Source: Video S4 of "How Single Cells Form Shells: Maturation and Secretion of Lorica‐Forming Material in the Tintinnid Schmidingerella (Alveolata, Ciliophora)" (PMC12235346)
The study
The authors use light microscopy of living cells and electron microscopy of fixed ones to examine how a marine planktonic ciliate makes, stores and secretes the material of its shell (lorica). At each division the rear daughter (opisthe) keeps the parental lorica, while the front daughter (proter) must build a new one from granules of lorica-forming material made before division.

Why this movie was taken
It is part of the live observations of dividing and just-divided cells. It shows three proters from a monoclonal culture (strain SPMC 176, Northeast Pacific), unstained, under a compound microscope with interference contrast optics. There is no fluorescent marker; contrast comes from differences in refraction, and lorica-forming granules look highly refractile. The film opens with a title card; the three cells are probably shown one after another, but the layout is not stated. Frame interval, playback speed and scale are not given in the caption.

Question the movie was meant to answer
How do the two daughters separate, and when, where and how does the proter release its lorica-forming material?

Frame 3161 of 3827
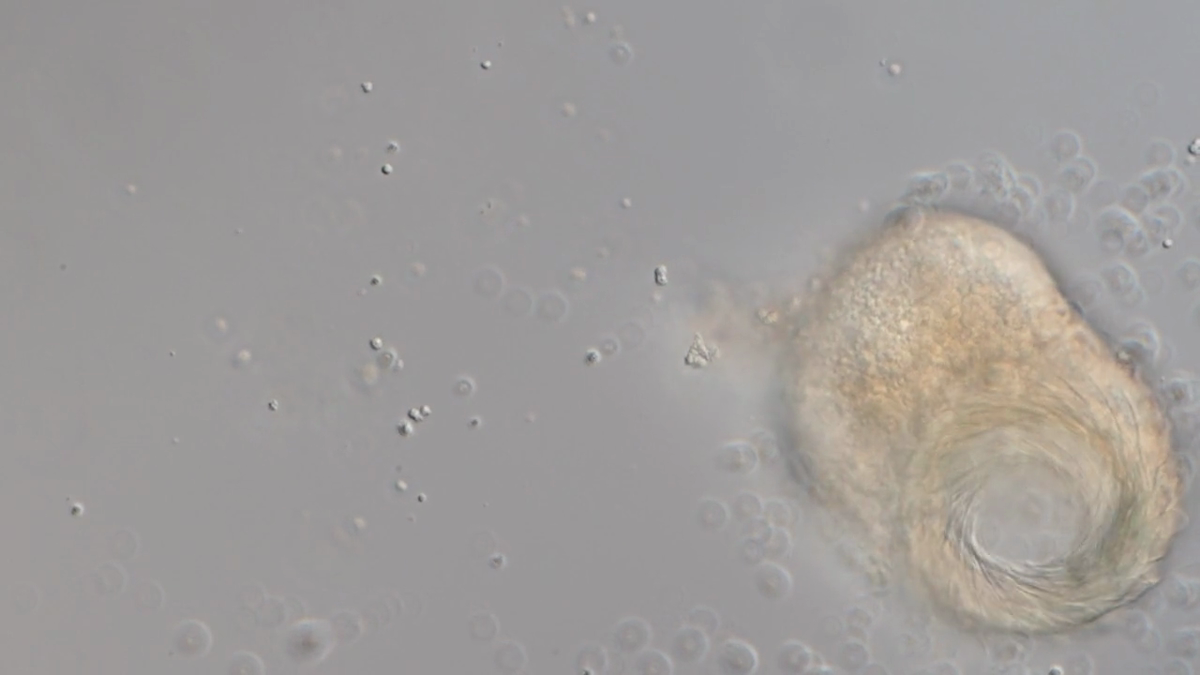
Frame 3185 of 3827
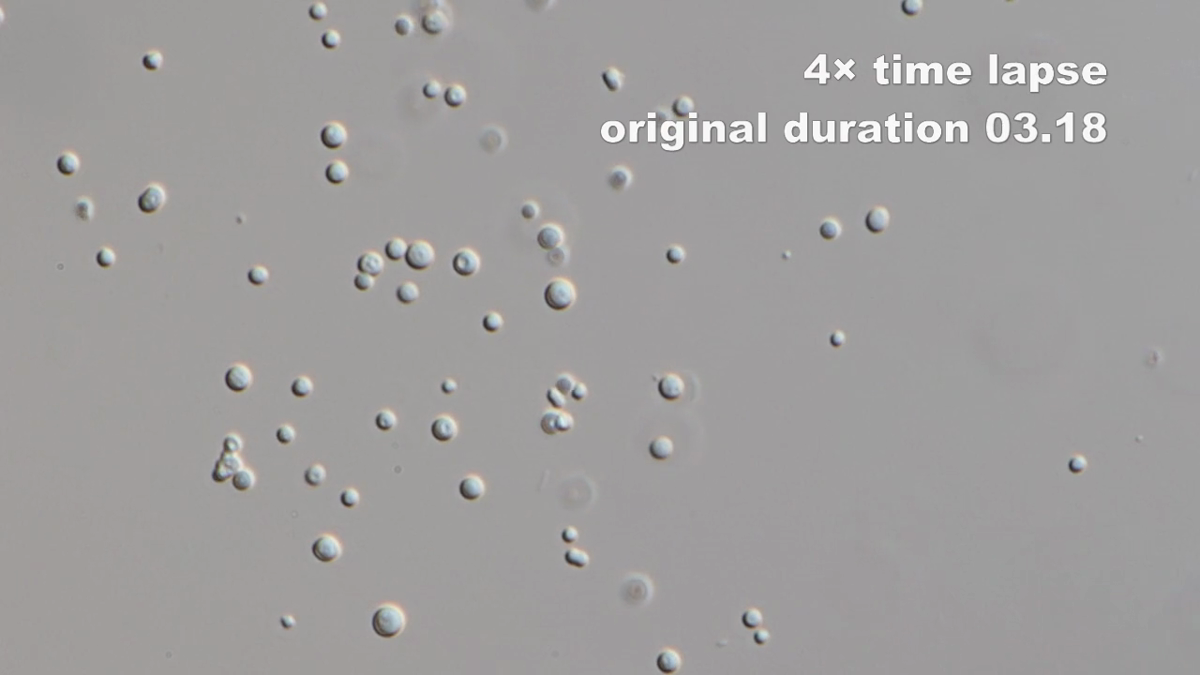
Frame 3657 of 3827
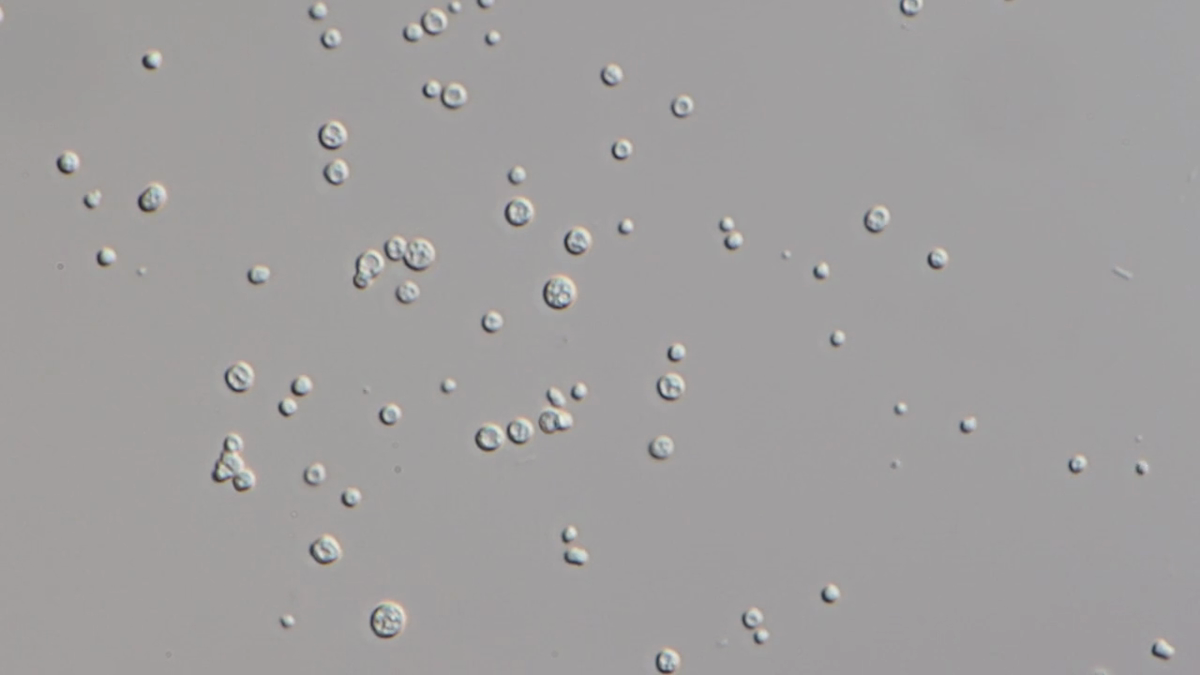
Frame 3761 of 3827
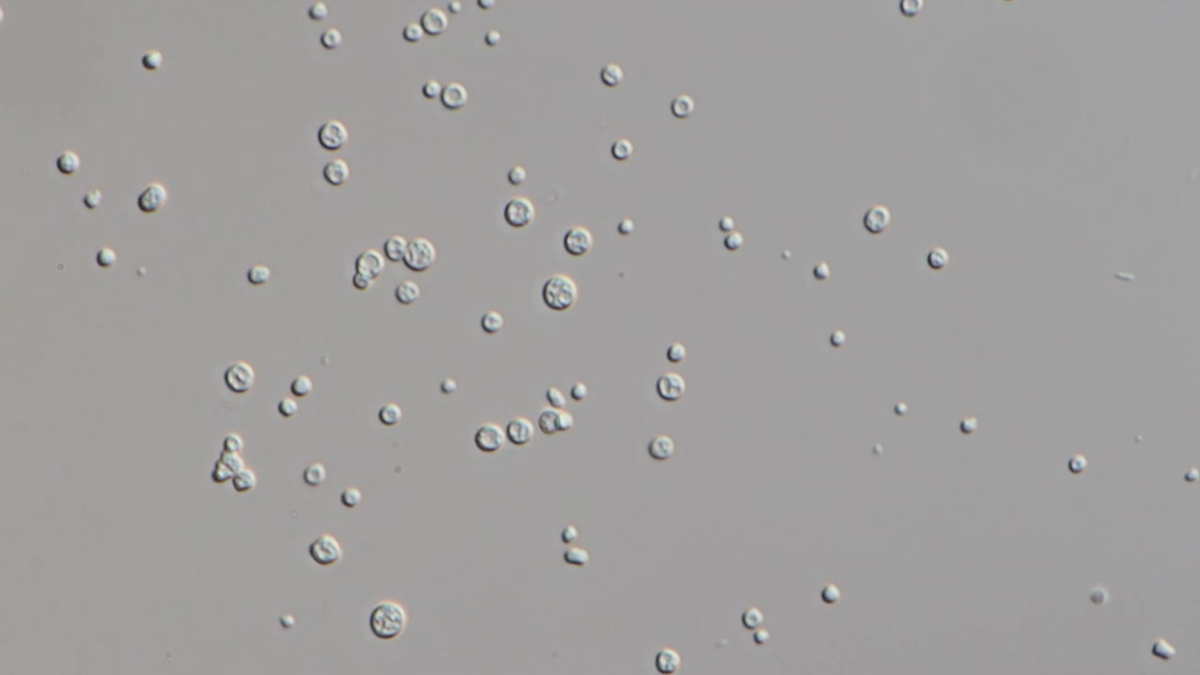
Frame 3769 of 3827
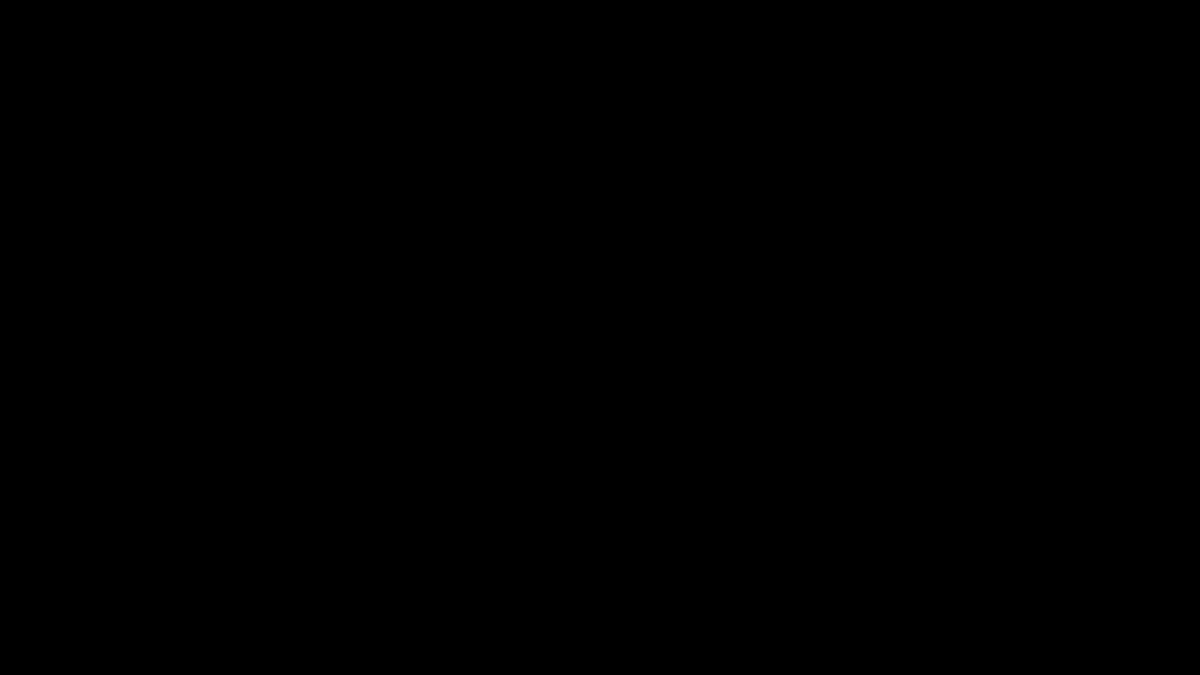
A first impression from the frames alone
Released globules become compartmented with no cell present. Seen: globules that begin nearly smooth, including the largest, develop inner rings and then several pale compartments with thin partitions. Most of the change is done well before the end, and outer size grows little. Inference: the material may demix into dense and watery phases, or a core may hydrate. This would be a self-driven step between granule and wall, possibly related to the alveolar texture of some tintinnid walls, but that link is a guess.

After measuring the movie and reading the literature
Shed shell globules grow inner chambers unaided
In one filmed field, all six of the largest tracked droplets of shell material shed by a single-celled plankter turned from nearly smooth to many-chambered over minutes with no cell in view, which is mostly the foaming the authors already describe.

What could not be tested comes first: there is no focal stack, no change of medium, and no record of which globules had fused. The evidence is one field from one specimen.

When this tintinnid divides, the front daughter must build a new shell from stored granules. The end of this film shows released material with no cell in view. The first reader saw nearly smooth globules become chambered, and that is correct. Of 24 tracked globules, inner texture rose more than 1.5-fold in 6 of 6 large, 9 of 13 middle-sized and 1 of 5 small ones. The large ones went from 7.4 to 19.6 grey levels, mostly well before the end, and widened by 5-8%. Close-ups show faint spots, then pale chambers that enlarge.

Focus is the obvious artefact. Blurring a late frame until the chambers fade also halves the rim's sharpness or worse, yet the rim was sharp at the start. The real refocus changed the large globules by about 5%. Focus does account for part of the middle-sized gain.

Several results weaken the finding. With a fixed measuring window, the link with size drops from rho 0.81 to 0.60, and 0.49 at the end. A fade cut adds a step, and two of the six large globules do not clearly rise on both sides of it. Some globules have a faint inner disc from the beginning.

In Video S5, merged clumps foam by eye, but my measurement failed there: 2 of 6 clumps and 0 of 13 smaller bodies rose, and a clump that visibly foams read as falling, because focus changed. Lone S5 globules are therefore untested. Granules still inside a cell in S3 look smooth.

The source paper owns most of this. It describes homogeneous granules that meet sea water, merge and develop expanding alveoli like those of the finished wall (Figure 9; wall in Figure S12). It says isolated granules in disturbed specimens form one minute chamber, and proposes that sea water enters. Figure 8 shows released bodies with inner spots or chambers. The first reader's tentative link to the wall is the authors' conclusion; 'demixing' and 'core hydration' remain untested.

What is left is small: chambers form with no cell in view, and perhaps more in larger globules. If the large ones are fused, that fits the paper's rule. The cells were confined and could not build shells, so abnormality is possible. Focal stacks of globules with known fusion history would decide.

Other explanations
1) Refocusing or a focal level that hides chambers present from the start: about 7% for the large globules. Against: rim sharp at start, blur control, refocus effect about 5%. For: explains part of the middle-size gain; faint spots at 3179; no stack. 2) Degradation or slide artefact (heat, drying, pressure) in stalled material: about 10%. For: confined cells that cannot build a lorica. Against: similar foam by eye in S5, though those cells were confined too. 3) Return of morula-like subunits: about 3%. The paper places these very briefly just after extrusion, before swelling and merging; here chambers arise over minutes from near-smooth globules. 4) Sea water infiltration (the authors' hypothesis) or internal demixing: both are mechanisms within the preferred explanation and neither is tested. Larger condensates also trap more dilute droplets after a composition change, a resemblance only; chambers in the smallest globules may simply be unresolved.

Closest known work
Nearest: PMC12235346 (source, opened), same material and same alveolarization, including isolated granules with one minute chamber. Left as new: only that, in one field, round separate-looking globules get several chambers with no cell in view and 5-8% growth in diameter, more in larger ones. PMC11853588 (passages opened): at least 4.5-fold swelling after secretion; no chamber time course in passages read. PMC9908939 (passages opened): condensates form trapped dilute droplets after a composition change, more in larger bodies; different material. PMC10275875 (passages opened): enzyme-driven vacuoles in DNA droplets; different driver. Campbell 1927 and Laval-Peuto 1981 known to me only as cited in the source.

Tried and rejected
Counting chambers by local maxima: the count already scaled with size at frame 3200 when globules looked smooth (9 peaks in the largest, rho 0.90), so it measures area. S5 texture measurement: failed its own visible positive, so it counts neither way; my earlier statement that isolated S5 globules hardly change is withdrawn. A long hidden gap at the cut: not supported by drift. Tracing globules back to release or fusion: impossible, earlier shots are other fields and focal planes. No usable scale, so no micrometre sizes. Literature searches on secreted foaming granules found nothing nearer.

